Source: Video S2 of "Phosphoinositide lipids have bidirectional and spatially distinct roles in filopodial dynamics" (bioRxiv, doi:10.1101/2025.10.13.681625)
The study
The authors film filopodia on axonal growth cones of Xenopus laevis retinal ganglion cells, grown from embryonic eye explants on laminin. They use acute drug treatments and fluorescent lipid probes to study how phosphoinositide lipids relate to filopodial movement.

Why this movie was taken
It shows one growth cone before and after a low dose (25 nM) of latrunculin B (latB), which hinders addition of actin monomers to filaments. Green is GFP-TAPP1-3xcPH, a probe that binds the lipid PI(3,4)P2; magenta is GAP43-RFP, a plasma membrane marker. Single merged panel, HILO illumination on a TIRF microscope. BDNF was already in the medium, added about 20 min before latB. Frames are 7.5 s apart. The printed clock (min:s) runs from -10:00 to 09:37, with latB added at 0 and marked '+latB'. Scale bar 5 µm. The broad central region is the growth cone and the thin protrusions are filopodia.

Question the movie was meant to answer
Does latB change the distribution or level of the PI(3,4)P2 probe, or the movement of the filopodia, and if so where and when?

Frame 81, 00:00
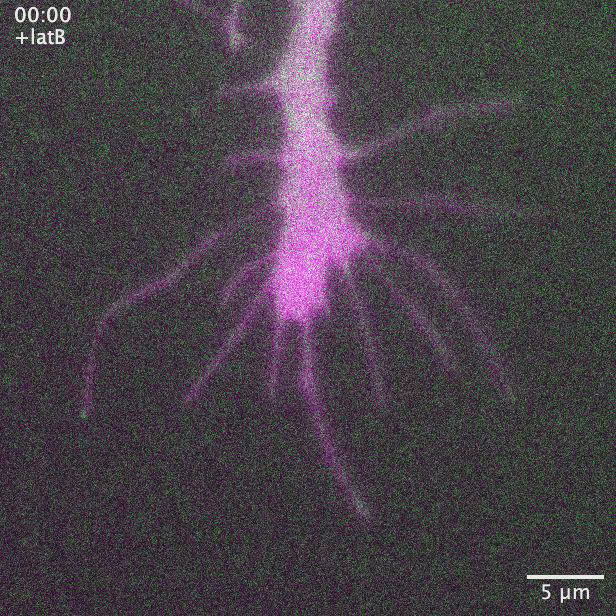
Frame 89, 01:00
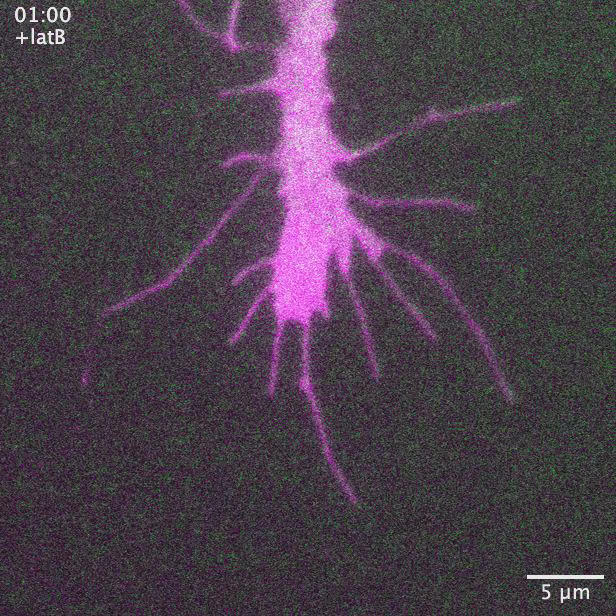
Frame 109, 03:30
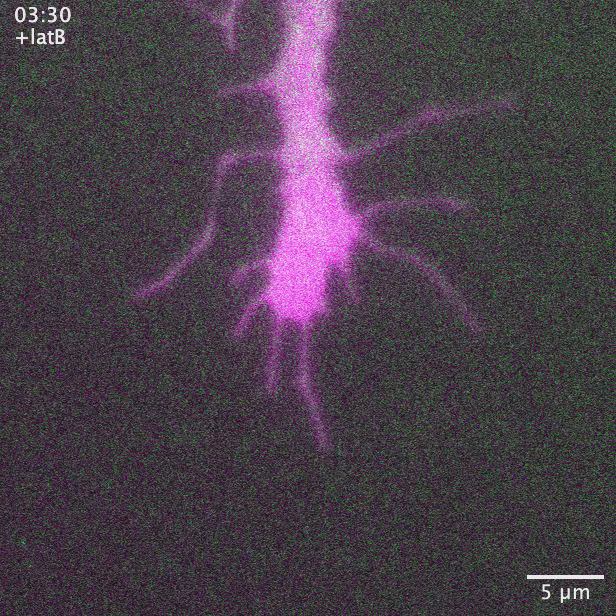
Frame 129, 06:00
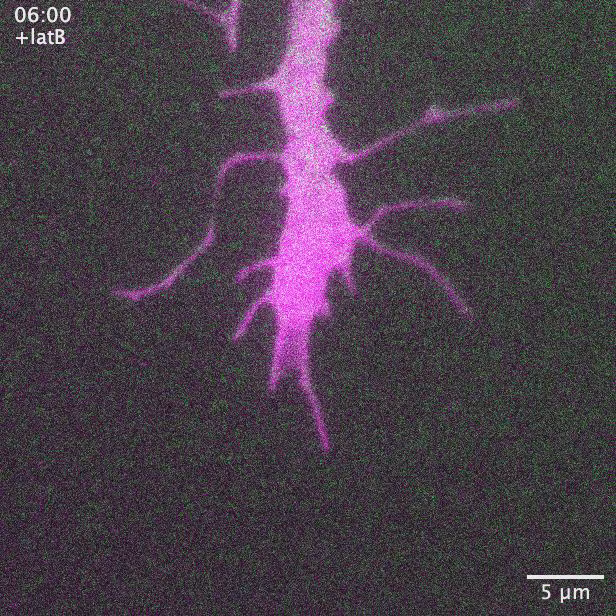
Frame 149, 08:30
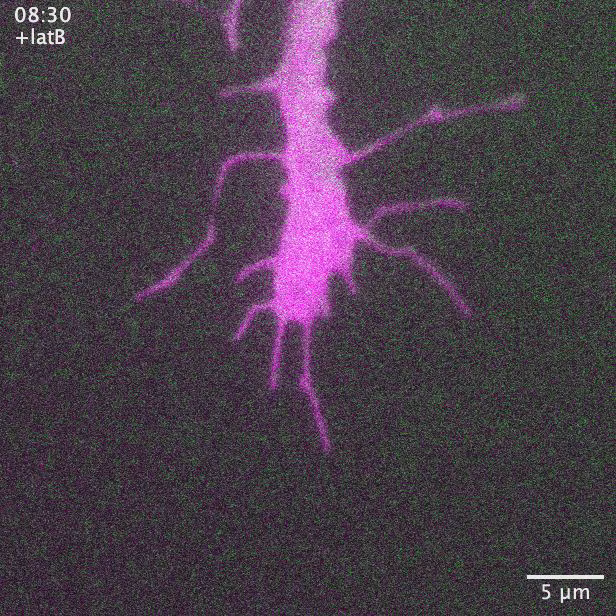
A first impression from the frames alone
Tip PI(3,4)P2 disappears while filopodia still move several micrometres, and stalling follows minutes later. Seen: clear TAPP1 tip spots are last present at 00:22–00:30. Afterwards filopodia still retract until about 03:07, one grows about 5 µm and another nearly 2 µm, none with a clear spot. Most tips stall only from about 04:00. Known: low-dose latB limits monomer addition, and PI(3,4)P2 recruits actin regulators such as lamellipodin. Inference: tip PI(3,4)P2 is not lost because tips stop. It may depend on barbed-end assembly itself, so actin would sit upstream of, or in feedback with, the lipid. Caution: spots had already thinned to about two tips before the drug, and there is no vehicle or washout here.

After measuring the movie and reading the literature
Actin drug removes filopodial-tip lipid before filopodia stall
In this nerve growth cone, spots of a signalling lipid at filopodial tips were absent from about a minute after a low dose of an actin-blocking drug, while the filopodia took about four minutes to fall still; the source paper already reports this over several growth cones and draws the same conclusion.

The first reader saw the PI(3,4)P2 probe vanish from filopodial tips soon after low-dose latrunculin B, while filopodia kept moving for minutes, and inferred that actin assembly sustains the lipid. The sequence is there. It is also the stated result of the movie.

First, what limits it. Loss timed to the drug is clear in only one of four tracked tips, the central filopodium. The right curved tip had lost its steady spot by -00:30 and the long left tip by -02:00, apart from brief reappearances; the fourth seldom had one. I found no latB vehicle or washout in the Methods, and neither an inactive probe nor actin flow can be tested here.

In the pixels, strong spots averaged 0.8-1.7 per frame before latB, last occurred at 00:30, and were absent in 73 of 73 later frames, against a longest earlier gap of six. Averaged images show enrichment over the shaft falling from 1.8-2.6 fold to 1.02-1.09 in three of three tips, so no faint steady spot was hidden. Sharpness switching and bleaching do not explain it. Undrugged Video S1 has spots in 119 of 119 frames.

Movement lasts longer. Central retracts about 5 um by 03:00 and the right curved tip about 6 um by 04:00; four of six tracks are then nearly still. But this is mainly retraction, which needs no assembly. The upper-left extension may be passive. The movie therefore does not show that polymerisation outlasts the lipid; both may fall together.

Static tips carried spots before the drug but almost never after in three of four filopodia (central 34/42 to 0/54). Lack of movement alone therefore does not remove spots, though most later static frames come from the stalled phase. Dependence on tip actin assembly is the likeliest cause (about 0.6, inferred), and leans on the paper's pooled cones more than on this one.

The paper says the probe is lost within 90 s, before stalling, and that new actin incorporation stimulates PI(3,4)P2 synthesis. Fig. 4E shows this central filopodium; Fig. 4D and F give the two time courses; SI Fig. 3E-F shows no change elsewhere. In Fig. 3F, from another experiment, DMSO does not lower tip signal. The nearest independent result is lamellipodin leaving the leading edge when actin dynamics are blocked (PMC4543927).

Verdict: real, already in the source paper, little left to add.

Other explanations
1. Spots vanish because tips switch to retraction: about 0.2. For: retracting tips already had few spots (pooled 19% of 67), and central dims as retraction starts at about 00:30. Against: static tips later lack spots too.
2. Addition artefact, or spontaneous fading coinciding with the drug: about 0.15. For: no latB vehicle or washout found in Methods; whole-cone spots had halved before latB; long gaps occur undrugged in 3 of 4 tips. Against: 9 min of absence in every tip; central timing; in the paper's Fig. 3F, DMSO does not lower tip signal (p=0.072, trend upward), though that is a different experiment; cone and whole-filopodium signal unchanged.
3. Lost probe access or binding partners rather than lipid: about 0.05, not separable.
4. Bleaching or focus: under 0.02.

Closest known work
Source preprint 10.1101/2025.10.13.681625 (opened): same observation, cone and conclusion. Nothing substantial is left as new.
PMC4543927 (passages read), nearest independent paper: in XTC cells, leading-edge lamellipodin, whose PH domain binds PI(3,4)P2, is rapidly lost on a jasplakinolide, latB and Rock-inhibitor cocktail; a C-terminal lamellipodin fragment also dissociates on 100 nM cytochalasin D. Same: edge complex needs dynamic actin and free barbed ends. Differs: lamellipodium, adaptor not lipid probe, other drugs. Left over: the lipid probe at filopodial tips, which the preprint reports.
PMC11006392 (passages read): same laboratory and cells, TOCA-1 and tip movement; no latrunculin passage found.
Abstract only: PMC3737352 (PIP3 drives growth cone actin, the opposite direction), PMC10022686 (myosin-X carries lamellipodin to tips).

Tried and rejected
Withdrawn after a per-filopodium check: that the right curved filopodium lost its spot after latB while static; its steady spot had gone by -00:30. The pooled static comparison (60% to 1%) is replaced by per-filopodium counts because central supplied over half the positive tip-frames. 'One grows about 5 um': traced to the upper-left filopodium, spot-free, but coincident with swinging and joining of the long-left one, so possibly passive. First script failed; skeleton endpoints were too noisy, so sector-based tips were used; they jump for upper-right, and lower-left A merges with its neighbour after the drug, so neither supports movement claims. Focus switching and bleaching rejected.

